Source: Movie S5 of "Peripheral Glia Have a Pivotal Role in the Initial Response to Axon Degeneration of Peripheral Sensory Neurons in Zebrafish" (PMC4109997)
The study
The authors use a drug-activated system to damage cranial sensory neurons in living zebrafish larvae and film how the neurons and surrounding cells respond. Sensory neurons of cranial nerves V, VII, IX and X express bacterial nitroreductase fused to mCherry (Ntr), which converts metronidazole (Met) into toxic products.

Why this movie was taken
It shows one 4 days post fertilization foxD3-/-;Ntr larva, a mutant used because it lacks peripheral glia, in 10 mM Met. Movies of Met-treated larvae with glia are the comparison. Red is mCherry, made in sensory neuron cell bodies and axons, including their terminal field (plexus) in the hindbrain. Expression is variegated, with variable ectopic expression. Glia and immune cells have no marker of their own. Single panel, probably epifluorescence; anterior left, dorsal top. The caption gives 23 h of Met and one image every 5 min, but the file's roughly 425 distinct frames do not match this, so exact timing is unsure. No printed clock or labels; scale not given.

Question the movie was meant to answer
Without peripheral glia, what happens to the red signal in and around the sensory neurons and axons during Met exposure, and when?

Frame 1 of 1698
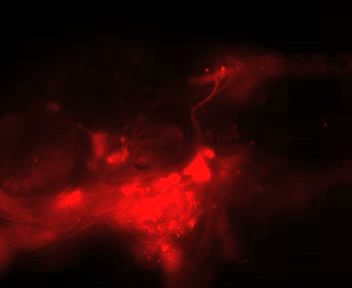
Cranial sensory neurons keep their cell bodies in ganglia beside the hindbrain. Each sends a peripheral axon toward skin, pharynx or viscera and a central axon into the hindbrain, where its terminals relay sensation. Normally Schwann cells wrap these axons and satellite glia surround the somata; this foxD3 mutant lacks them, and in other work the mutation also reduces some crest-derived neurons. Ntr-mCherry marks the neurons and makes them vulnerable: it reduces metronidazole to cytotoxic products, so injury should begin inside the expressing cells. The test is whether axons break down, and their debris is cleared, differently without glia, leaving phagocytes such as macrophages, unlabelled here, as candidate scavengers.

At the start, the neurons' central pathway still looks connected. From a compact, strongly expressing cluster, probably one of the posterior ganglia (IX/X), a thin, continuous axon bundle climbs dorsally, splits and enters the hindbrain plexus, with no obvious gaps. Fainter peripheral fibres run anteriorly and ventrally. The large mass ventral to the cluster is too bright to resolve into individual neurons and may include ectopic expression. Puncta along its lower edge could be small cells, varicosities or early debris; one frame cannot distinguish these, so they serve as a baseline.

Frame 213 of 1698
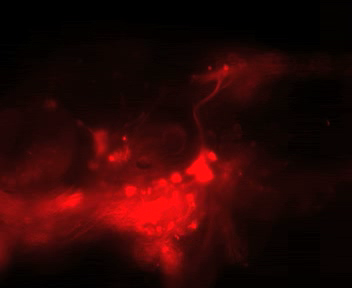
The sensory neurons have not visibly begun to degenerate. Their central axons still run unbroken from the posterior ganglion cluster to the hindbrain, where the bundle divides and the plexus keeps its signal, with no beading or gaps. Metronidazole must enter the tissue, be reduced by Ntr and build up damage before a neuron fails. In glia-containing larvae of this line, some sensory neurons were already dying and the most distal axons altered after 2 h of drug [PMC4749159]. At about 3 h here, early deaths could therefore be hidden inside the glare of the ventral mass or lie in fine peripheral endings that cannot be resolved; the intact central axons do not exclude them.

The main change is that rounded cells or small cell groups along the dorsal edge of the ventral mass, probably epibranchial (vagal) neurons, separate from the surrounding glow early in the interval and then hold their places. Early rounding of injured somata could contribute, but nearby fibres also sharpen, so reduced haze or a focus shift is likelier. Many of the ventral puncta noted at baseline also persist, which favours cells or varicosities over fresh debris.

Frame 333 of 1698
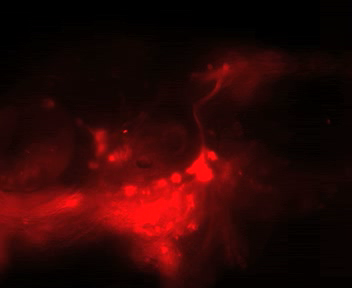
The main central pathway still holds. The axon bundle from the posterior ganglion cluster reaches the hindbrain without a gap, and the plexus keeps its signal, so any metronidazole damage has not yet broken this projection. The two dorsal branches are harder to separate, but fibres and puncta elsewhere soften too, so focus is a likelier cause than axon loss.

The clearest active change is in one small mCherry-positive body above the anterior cell group, between eye and ear. It is round at first, then elongates, bends and shifts slightly dorsally while its neighbours stay put, so it moves on its own. It could be a phagocyte carrying mCherry debris, a motile ectopic cell or a neurite fragment; with no immune marker and no engulfment seen, that stays open. A small cell beside the posterior cluster also becomes less round, possibly early soma injury, though blur could contribute.

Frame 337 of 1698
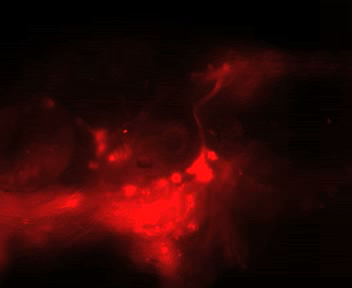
The sensory neurons show no new structural injury in this interval. It spans only about one recorded time step, probably a few minutes, so a stable projection here says little about how long axons survive without glia. The central bundle still runs unbroken from the posterior ganglion cluster to the hindbrain plexus, and the rounded cells along the dorsal edge of the ventral mass keep their outlines and positions. No soma blebs or loses its mCherry, so no cell visibly loses membrane integrity, although metronidazole damage could be building up inside.

The small mCherry-positive body between eye and ear stays essentially in place, so its earlier movement does not continue measurably here, and its identity remains open. A few ventral puncta brighten or fade while nearby fine fibres change sharpness, which fits a slight focus shift better than fresh debris or its removal by phagocytes.

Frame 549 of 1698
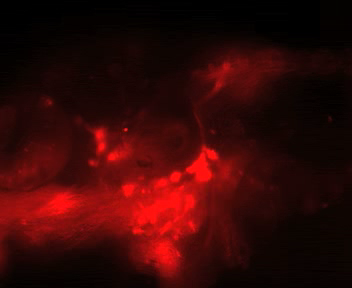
The central axons show what is probably their first sign of injury, at the point where the bundle divides to enter the hindbrain. One of the two dorsal branches can no longer be followed, and a bright swelling forms at the fork early in the interval, then becomes rounder. The bundle also loses about a third of its contrast at the bend below, while its straight lower shaft changes little. Cargo piling up where an axon is failing would produce such a swelling, although the softer plexus means focus contributes. The bundle is still continuous, so this is not yet fragmentation.

The ventral mCherry-positive tissue is reorganising too, possibly from metronidazole injury. Its nearly uniform signal gradually resolves into irregular clumps with darker gaps, most clearly late in the interval, and the anteriormost rounded cell on its dorsal edge becomes angular. Ntr-expressing cells that shrink and lose contact with neighbours would produce this. However, the signal ventral to the mass and the anterior streak brighten over the same period, as does the haze across the whole head, so a focus drift exposing cells already separate could account for part of it. No cell visibly bursts or disappears. The small body between eye and ear stays nearly stationary, giving no evidence of active scavenging.

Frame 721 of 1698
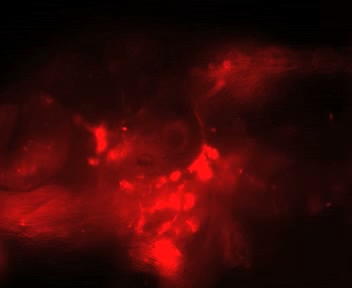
Injury in the mCherry-positive cells now looks more convincing. The anteriormost cell on the dorsal edge of the ventral mass, angular before, turns ragged early in the interval, then granular, and ends as a smaller, uneven cluster. Further back along the same edge, one rounded cell or cell group splits into smaller lumps late in the interval, while the cell nearest the posterior ganglion stays smooth, so focus alone explains this poorly. Metronidazole products are probably killing cells one by one, with variegated Ntr levels setting the order. The ventral mass also opens into strands and clumps around widening dark gaps, consistent with cell shrinkage or loss. The anterior streak brightens until early in the interval and then fades to striated tissue, but a tilt or focus drift could contribute there.

The central axons change less. The bundle remains traceable from the intact posterior cluster but stays faint at its bend, and its lower shaft dims slightly. The swelling at its hindbrain entry persists and rounds up, and a few other rounded bodies become distinct in the plexus beyond it. That suggests beading that began at the terminal end, though a complete break is not established. No cell visibly engulfs debris, so clearance remains undemonstrated.

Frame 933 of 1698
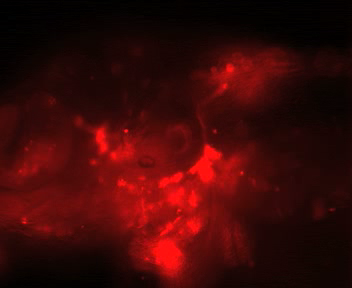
Cell injury is spreading among the mCherry-positive neurons while the central projection stays connected. The elongated anterior cell group behind the eye, solid until now, narrows and becomes notched late in the interval, and the small round cell beneath it shrinks and dims. Nearby puncta stay sharp, so real soma shrinkage is likelier than blur. In the ventral mass, the anterior strands thin early to a fine thread and scattered grains, and the larger clumps later shrink and become uneven. This suggests cells breaking down in sequence, with remnants persisting rather than being cleared promptly.

The rounded cells beside the posterior ganglion lose their separation and form a lumpy band, which could be swelling, contact or reduced focus.

The central bundle still reaches the hindbrain, but its bend does not regain contrast, so local axon thinning remains possible there even though the straight shaft holds. The swelling at its entry becomes more compact and about half again as strong against its surroundings, and rounded bodies beside it in the plexus brighten. This strengthens the case for terminal beading, although some of these bodies could be cells. The small body between eye and ear briefly elongates and rounds again, without visible engulfment.

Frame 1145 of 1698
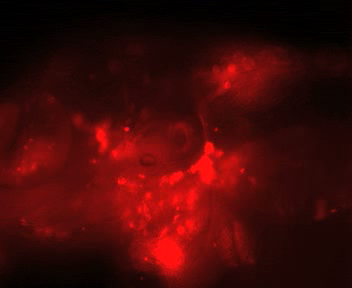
Injury now appears to reach the posterior ganglion, until now the most stable group of neurons. Its dorsal shoulder, where the central axons leave, consists of the ganglion's apex and an oval cell lying against it. About midway through the interval, within roughly 20 minutes, the oval cell loses its inner part, a dark gap opens between it and the ganglion, and the apex rounds up. The apex then holds its shape, while the posterior piece dwindles further; the ventral part stays solid. A change this fast and local, with neighbouring puncta unchanged, fits collapse of a single soma, probably as metronidazole products overwhelm it. It also weakens the idea that this ganglion was simply spared.

The ventral tissue breaks down further: its larger clumps give way to small rounded bodies, and the oblique strand shortens and fragments late. These remnants stay in place, so dispersal or clearance looks slow.

The central bundle's shaft remains traceable above the damaged shoulder. The compact swelling at its hindbrain entry persists, and it formed long before this soma collapsed, so terminal injury may lead soma injury here, as in dying-back degeneration. Which axons belong to the collapsing cell cannot be told. The small body between eye and ear stretches and rounds again, without visible engulfment.

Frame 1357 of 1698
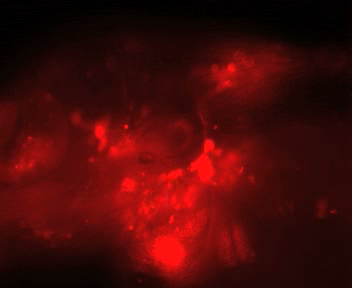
Debris from the dying cells is probably being redistributed, and perhaps collected. The anteriormost remnant on the dorsal edge of the ventral tissue stays small and granular through the first half, then within a single five-minute step becomes a larger, rounded, brighter body. It narrows to a wedge soon afterwards and rounds again by the end. Grains and cells beside it do not sharpen at that step, so a focus change explains this poorly, and a dying cell is unlikely to regain mCherry this way. A phagocyte arriving with or gathering mCherry debris would fit both the sudden appearance and the changing outline, but swelling of the remnant is also possible and no engulfment is seen.

Ventrally, the small rounded bodies just above the brightest mass blur late into finely granular material, and the oblique strand dwindles to a short rod. This suggests that the remnants break down further rather than simply persisting, though focus may contribute.

The posterior ganglion neurons keep their divided shape with little further loss. The straight shaft of their central bundle holds its contrast, the bend stays faint, and the plexus retains discrete rounded bodies, including the swelling at the fork. Even without peripheral glia, the shaft has not visibly fragmented despite extensive cell damage elsewhere.

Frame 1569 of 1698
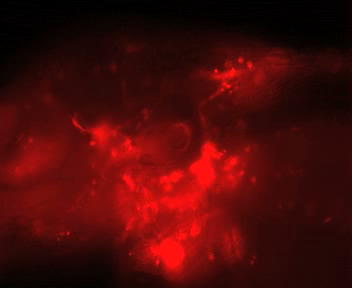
A small mCherry-positive cell is now clearly on the move. The body between eye and ear keeps its place for most of the interval, then late on stretches and travels anteriorly, covering about two of its own diameters in roughly 25 minutes to reach the rear edge of the anterior cell group; its neighbours stay put. Such crawling is unlike a neurite fragment or static debris and fits a motile phagocyte carrying mCherry, or a motile ectopic cell. The enlarged round body anterior to the ventral tissue also changes shape late, stretching and then becoming narrow and ragged, which fits a debris-laden phagocyte or a remnant breaking up. No engulfment is visible.

Part of the central projection survives. A field-wide focus jump about midway sharpens the hindbrain and a curved anterior neurite together, so neither is new growth. In this plane the central axons can be followed round their bend into the plexus, but the terminal field holds discrete round dots among short strands. At the movie's start, with the plexus also sharp, it was mostly smooth branches, so terminals have probably beaded or fragmented while blur hid the detail. The ganglion's divided shoulder also looks joined here, so that split is weaker evidence for cell loss.

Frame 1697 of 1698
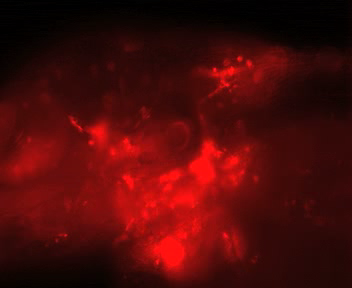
An anterior sensory neurite is now probably fragmenting. The curved process projecting from the anterior cell group begins smooth and continuous, becomes kinked by mid-interval, and ends as bright knots separated by a dimmer stretch, with only a faint link to its cell group. The hindbrain dots stay crisp throughout, so blur alone explains this poorly. Membrane and cytoskeletal breakdown after Ntr injury would produce such a pattern.

The small motile body that had reached this cell group merges with its outline early in the interval. The group's rear edge bulges for about 10 minutes and then flattens again, and the body is not seen afterwards, so it may have crossed over the group, left focus or been lost; contact does not show engulfment.

Just above the brightest ventral mass, a compact rounded body turns granular by mid-interval and then fades into scattered grains, adding to the stepwise loss of ventral cells.

The posterior ganglion stays solid. Its central bundle keeps nearly the same contrast throughout and can still be followed, faintly, round its bend. The plexus keeps its round dots and short strands almost unchanged, so any terminal debris is not being cleared quickly.

At the movie's end, cell and neurite damage is patchy, much mCherry debris remains, and no engulfment has been seen. Whether missing glia explain this persistence requires the glia-containing movies.

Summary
Ntr-expressing sensory neurons convert metronidazole into toxic products, so injury should start inside those cells, at rates set partly by their Ntr level. The picture advances every six file frames, giving about 283 images; at the captioned 5 min each this is about 23.5 h, so 100 frames is about 1.4 h. Until about frame 337 (~4.7 h), the central axons ran unbroken from the posterior ganglion cluster to the hindbrain. By 430-549 (~6-7.6 h), a swelling had formed where the bundle forks into the plexus and the bend had dimmed. By 721 (~10 h), the ventral mCherry-positive mass had opened into clumps and strands, and the anteriormost cell on its dorsal edge was granular, consistent with asynchronous death, though focus changes contributed. At about 1024 (~14 h), an oval cell on the posterior ganglion's shoulder partly collapsed within about 20 min. By 1697 (~23.5 h), the plexus held round dots and short strands and an anterior neurite was knotted and nearly detached, but the central bundle was still faintly traceable. The posterior ganglion's core stayed bright. Much apparent debris remained.

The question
Partly answered. Without peripheral glia, mCherry-positive cells still seem to fragment, from about 8 h onward (compare 337 with 721 and 1357), and axon change starts at the terminal fork at about 6 h. The bundle's straight shaft keeps most of its contrast to the end. In the glia-containing, Met-treated panther larva (Movie S4) the same stretch lost about half its contrast by ~8 h; in the Met-treated Ntr larva (Movie S1) the shaft stayed bright but became separated from the plexus. Slower loss without glia is therefore possible, not proved: these are single larvae with different focus and expression, and no Met-free control is shown here. The authors' later paper reports that debris phagocytosis and immune-cell recruitment depend on these glia [PMC4749159]. Persistent debris here agrees, but saturation, rising haze (also present in S4) and unlabelled phagocytes prevent measuring clearance. No engulfment was seen.

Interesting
1. A small mCherry-positive body between eye and ear shifts dorsally before 333, stays for hours, then crawls to the anterior cell group in about 25 min (1540-1570) and is lost from view by 1588. It could be a phagocyte carrying debris, so some scavenging cells might act without peripheral glia. Confidence is high in the movement and low in the identity. An mpeg1 macrophage or mpx neutrophil reporter would test it.

2. The anterior streak brightens until about 600, fades to a plateau by about 960 and is largely gone by 1357. If it is ectopic mCherry in jaw or other head muscle, Met may also injure non-neuronal cells, adding debris that attracts phagocytes. Confidence is moderate in the fading and low in the cause, since focus moved. A muscle marker, with Met-free and Ntr-negative controls, would test it.

3. Some hindbrain bodies look round with darker centres (1357), then compact (1697). They could be swollen terminals, or microglia holding debris, which would mean central clearance proceeds without peripheral glia. Confidence is low, because defocus makes rings and a focus jump lies between these frames. High-resolution stacks with apoeb-labelled microglia and a presynaptic marker would decide.

